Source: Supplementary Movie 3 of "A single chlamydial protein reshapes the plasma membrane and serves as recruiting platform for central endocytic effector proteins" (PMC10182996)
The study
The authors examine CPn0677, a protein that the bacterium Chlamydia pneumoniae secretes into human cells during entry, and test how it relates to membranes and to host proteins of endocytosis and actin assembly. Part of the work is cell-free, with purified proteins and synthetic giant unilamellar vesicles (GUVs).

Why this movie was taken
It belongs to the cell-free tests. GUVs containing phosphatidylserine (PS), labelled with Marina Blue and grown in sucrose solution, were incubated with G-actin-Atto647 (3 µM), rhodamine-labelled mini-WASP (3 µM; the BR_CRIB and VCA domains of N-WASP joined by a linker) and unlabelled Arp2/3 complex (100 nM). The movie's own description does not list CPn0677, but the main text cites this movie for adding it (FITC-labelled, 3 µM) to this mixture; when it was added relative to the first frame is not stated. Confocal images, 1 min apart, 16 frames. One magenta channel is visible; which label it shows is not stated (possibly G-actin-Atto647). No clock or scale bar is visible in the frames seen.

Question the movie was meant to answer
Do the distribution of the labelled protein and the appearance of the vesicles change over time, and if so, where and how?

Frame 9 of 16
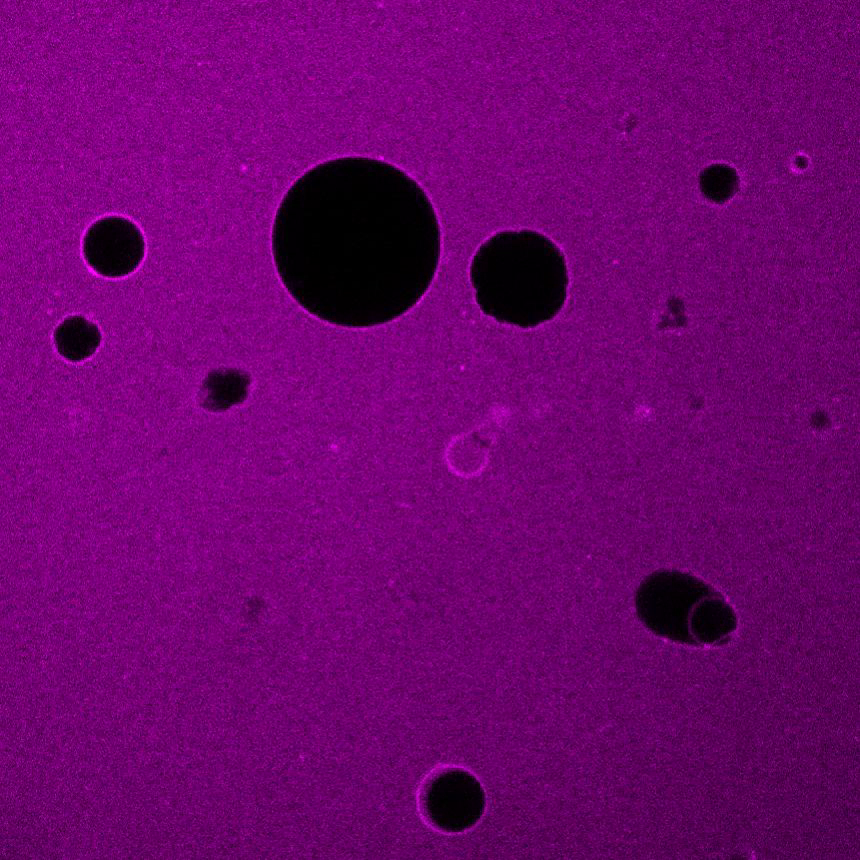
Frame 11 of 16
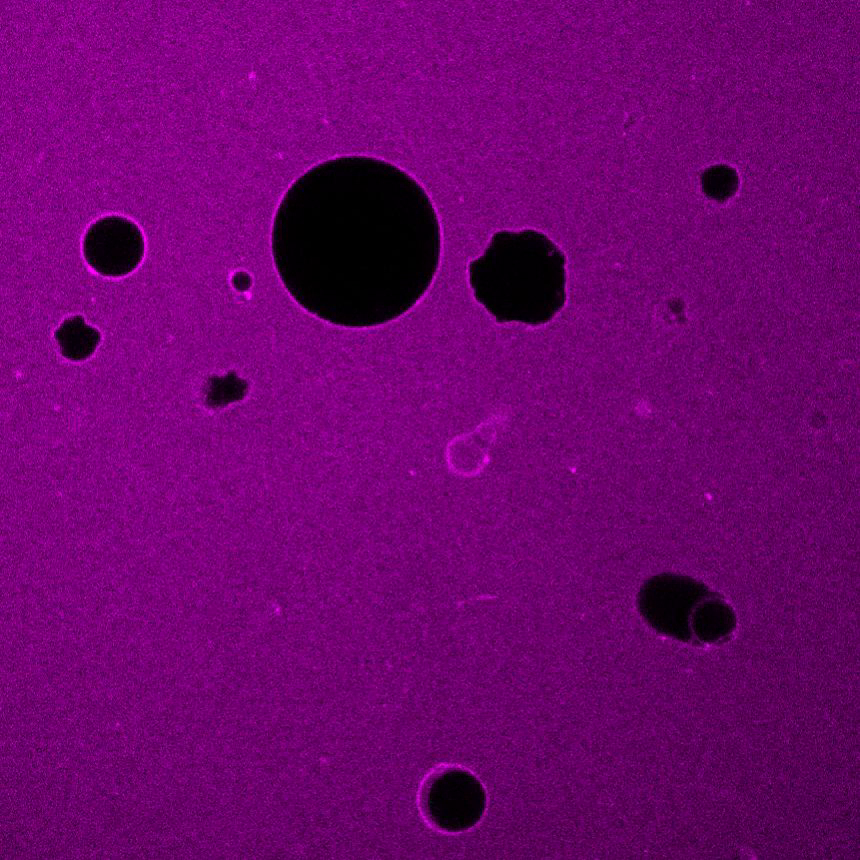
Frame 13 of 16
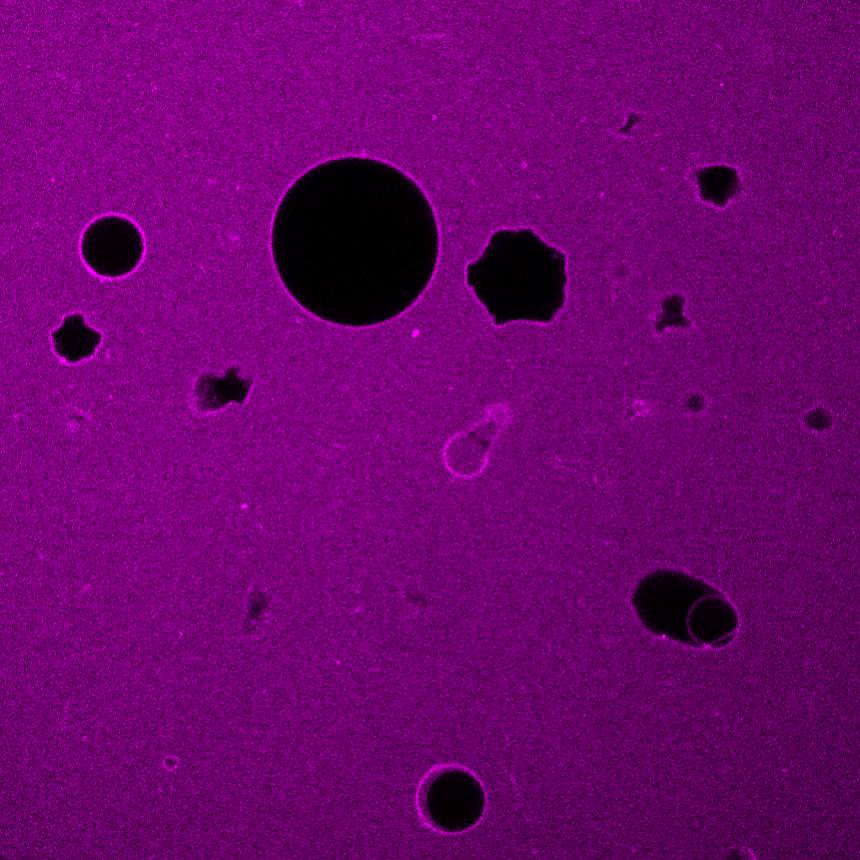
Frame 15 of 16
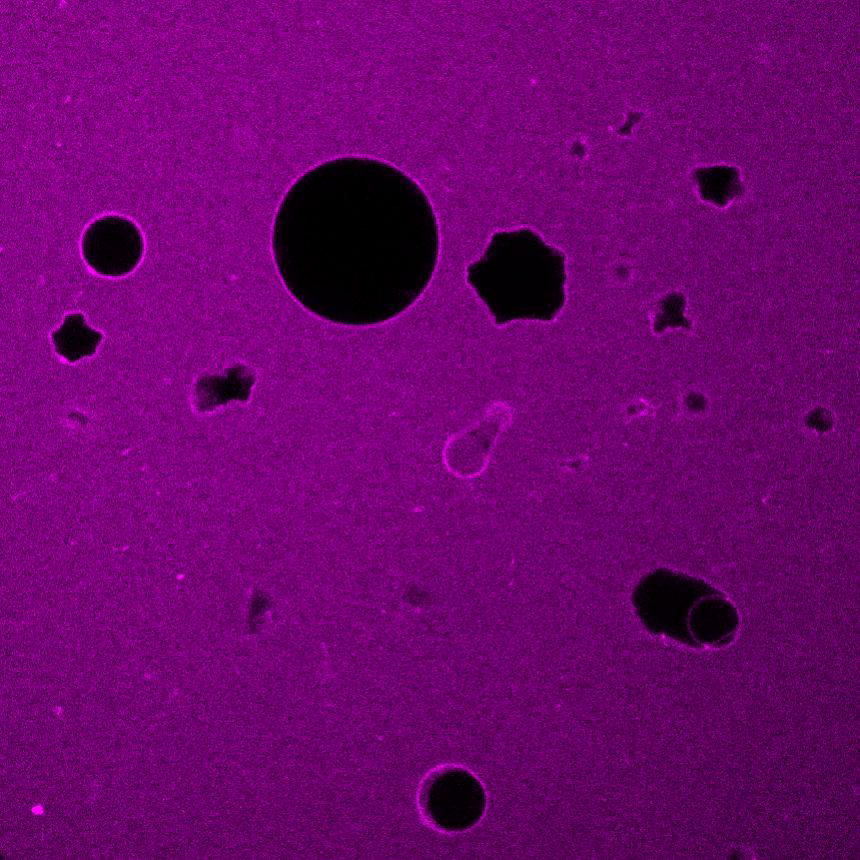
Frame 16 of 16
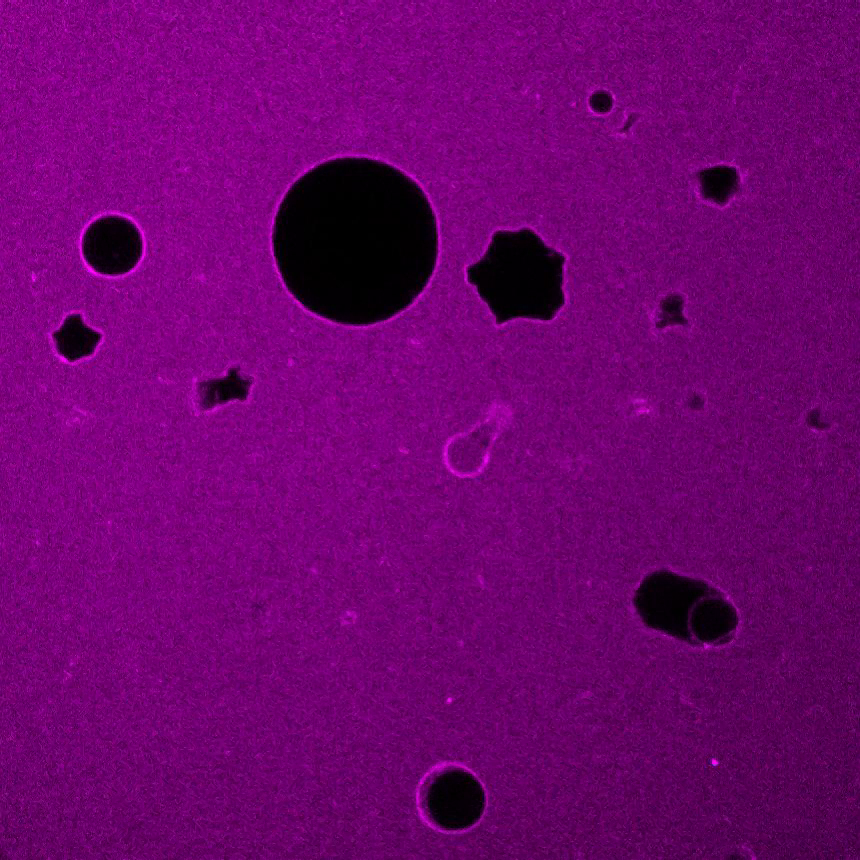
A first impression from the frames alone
A sealed vesicle buckles into concave facets between cusps that stay fixed for minutes. Seen: the outline is round through frame 7, scalloped in frame 9, and by frame 13 has about seven concave sides between sharp cusps. The cusps keep their angles to frame 16 while the sides sink, the lumen stays dark, and the rim follows both dents and cusps without a thick network filling the dents. Established: a fluid bilayer cannot hold sharp corners without a scaffold, pinning or phase boundaries. Inference: a thin coat on the membrane has become solid-like and the vesicle deflates under it. The coat's composition is unknown; the paper's CPn0677-only movie shows similar shapes, so actin may be unnecessary. A bacterial entry effector that solidifies a PS membrane surface would be a notable activity beyond recruiting host proteins.

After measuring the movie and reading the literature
Coated vesicle buckles into a fixed star shape
In this movie two of five clearly focused artificial membrane bubbles, mixed with bacterial and host proteins, dent inward between corners that stay put for minutes; the paper already reports such angular bubbles for the bacterial protein alone, and whether a stiff protein skin is the cause was not tested.

The tests that would settle the cause are missing: no photobleaching, rigidity measurement, CPn0677-free time-lapse under the same osmotic change, or 3D surface. What follows separates what is seen from what is inferred.

Seen: the second-largest vesicle is round through frame 7, scallops from frames 8-9, and by frame 13 has concave sides between sharp cusps. Circularity falls from 0.99 to 0.85 while the adjacent largest vesicle remains round, so focus and compression are not the cause. Cusps stay within 8 degrees from frame 13 to 16, and the shape correlates 0.94-0.99 with the last frame over frames 13-15. The lumen stays dark. One smaller focused vesicle does the same; three of five focused vesicles, including the one with the brightest rim, stay round.

From frame 7 to 16 mid-plane area drops 15.5% while contour stays 300-306 px. That fits a skin with a memory of shape losing volume beneath it. It is one optical section of one vesicle. Against it, the second faceting vesicle has an unsteady contour, and in Movie 1 contour shortens about 10% in three of three vesicles. Rim signal is nearly equal on cusps and sides and does not predict cusps.

Movie 1, with CPn0677 and no actin, shows similar shapes: circularity falls clearly in four of six vesicles, a fifth facets by eye, and the sixth barely changes. Actin is therefore not needed. But four of four tracked vesicles in Movie 2 and five of five in Movie 4 end round, although the paper says both contain 3 uM CPn0677. CPn0677 is not sufficient; what decides is unknown. The largest Movie 1 vesicle had let FITC signal in before faceting, so shrinkage of a sealed vesicle cannot be the general driver.

The paper reports the core phenomenon: CPn0677 stably deforms PS vesicles into 'characteristically angular structures' (Fig. 1f), ascribed to oligomers and inward force, with septins and DNA nanoparticles cited. It shows round vesicles for the actin/mini-WASP mixture (Fig. 4b; also Fig. S2f without actin). The nearest mechanism is influenza M1, whose multimeric shell deforms PS vesicles and survives detergent; septins also give faceted and spiky vesicles.

What is new is small: the known angular deformation also appears in two of five focused vesicles in the actin/mini-WASP movie, with fixed cusps. A shape-holding CPn0677 coat is the likeliest reading but remains inference; photobleaching, detergent extraction and a controlled osmotic step with and without CPn0677 would decide.

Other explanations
1. CPn0677 oligomers bend the membrane inward by a built-in angle, without deflation as driver (the paper's view). About 30%. For: the Movie 1 vesicle that leaked before faceting; evenly bright rim. Against: dents deepen as section area falls here; 9 of 9 tracked vesicles in Movies 2 and 4 end round, though I did not compare coat density between movies.
2. Actin/Arp2/3 shell or actin forces. About 7%. For: labelled rim here. Against: same shapes with no actin in Movie 1; 5 of 5 free vesicles in Movie 4, with visible filaments, stay round.
3. Bare-membrane osmotic shape change. About 3%. For: section area falls. Against: fluid bilayers round off corners (established). No bare control under the same osmotic change exists in these movies, so this is argued, not excluded.
4. Focus, drift, compression. Below 1% for the shape: the adjacent largest vesicle stays round in the same frames. Focus does alter areas by about 4%.

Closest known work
Nearest: PMC10182996 (source, opened): same protein and PS vesicles, stable angular deformation without actin. Left as new: the same faceting in the actin/mini-WASP movie, with cusps tracked.
Nearest mechanism: PMC6682550 (influenza M1, passages opened): DOPS GUVs become non-spherical and stay so; needs multimerisation; slow protein dynamics; similar protein amount on round and deformed vesicles; protein shell survives detergent. Differs: another protein; no cusp tracking in the passages read.
PMC6345803 (septins, passages opened): evenly coated GUVs faceted, then spiked with concave sides. Differs: filaments, PI(4,5)P2; authors judge membrane mechanics hardly change.
PMC9864314 (M1, passages opened): charged-membrane deformation with osmotic controls; polylysine also deforms. Differs: spherical invaginations.
PMC11344771 (SemD 2024, passages opened): same protein on PS-GUVs; no faceting in the passages found.
PMC5264427 and PMC5824810 (search abstracts only, not opened): M1-C tubular invaginations; DNA origami coats.

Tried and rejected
- First segmentation used wrong y coordinates and missed all but the largest vesicle; fixed in a check.
- Rim brightness in frames 6-8 as predictor of cusps: no relation (r = 0.02 and, in L2, 0.15).
- More coat, more faceting: against, since the brightest-rimmed vesicle stays round; it could be multilamellar or tenser, not testable.
- Inextensible membrane as a general claim: dropped. Contour is steady in one vesicle, unsteady in L2 and about 10% shorter in 3 of 3 Movie 1 vesicles.
- Sealed-vesicle osmotic deflation as general cause: dropped, because of the leaky Movie 1 vesicle. Its area threshold failed once the lumen filled, so its shape was read by eye.
- My earlier statement that vesicles without mini-WASP stay round was wrong: Movie 1 has none and facets. Withdrawn.
- Movie 4 low-circularity objects are clusters, touching or nested vesicles by eye and were excluded; one Movie 2 object (0.27) is a partly filled vesicle, excluded. Movie 2 'mid' was out of focus early (0.80) and ended at 0.98.
- Searches for solid protein coats, 2D crystals and actin shells gave no closer match.

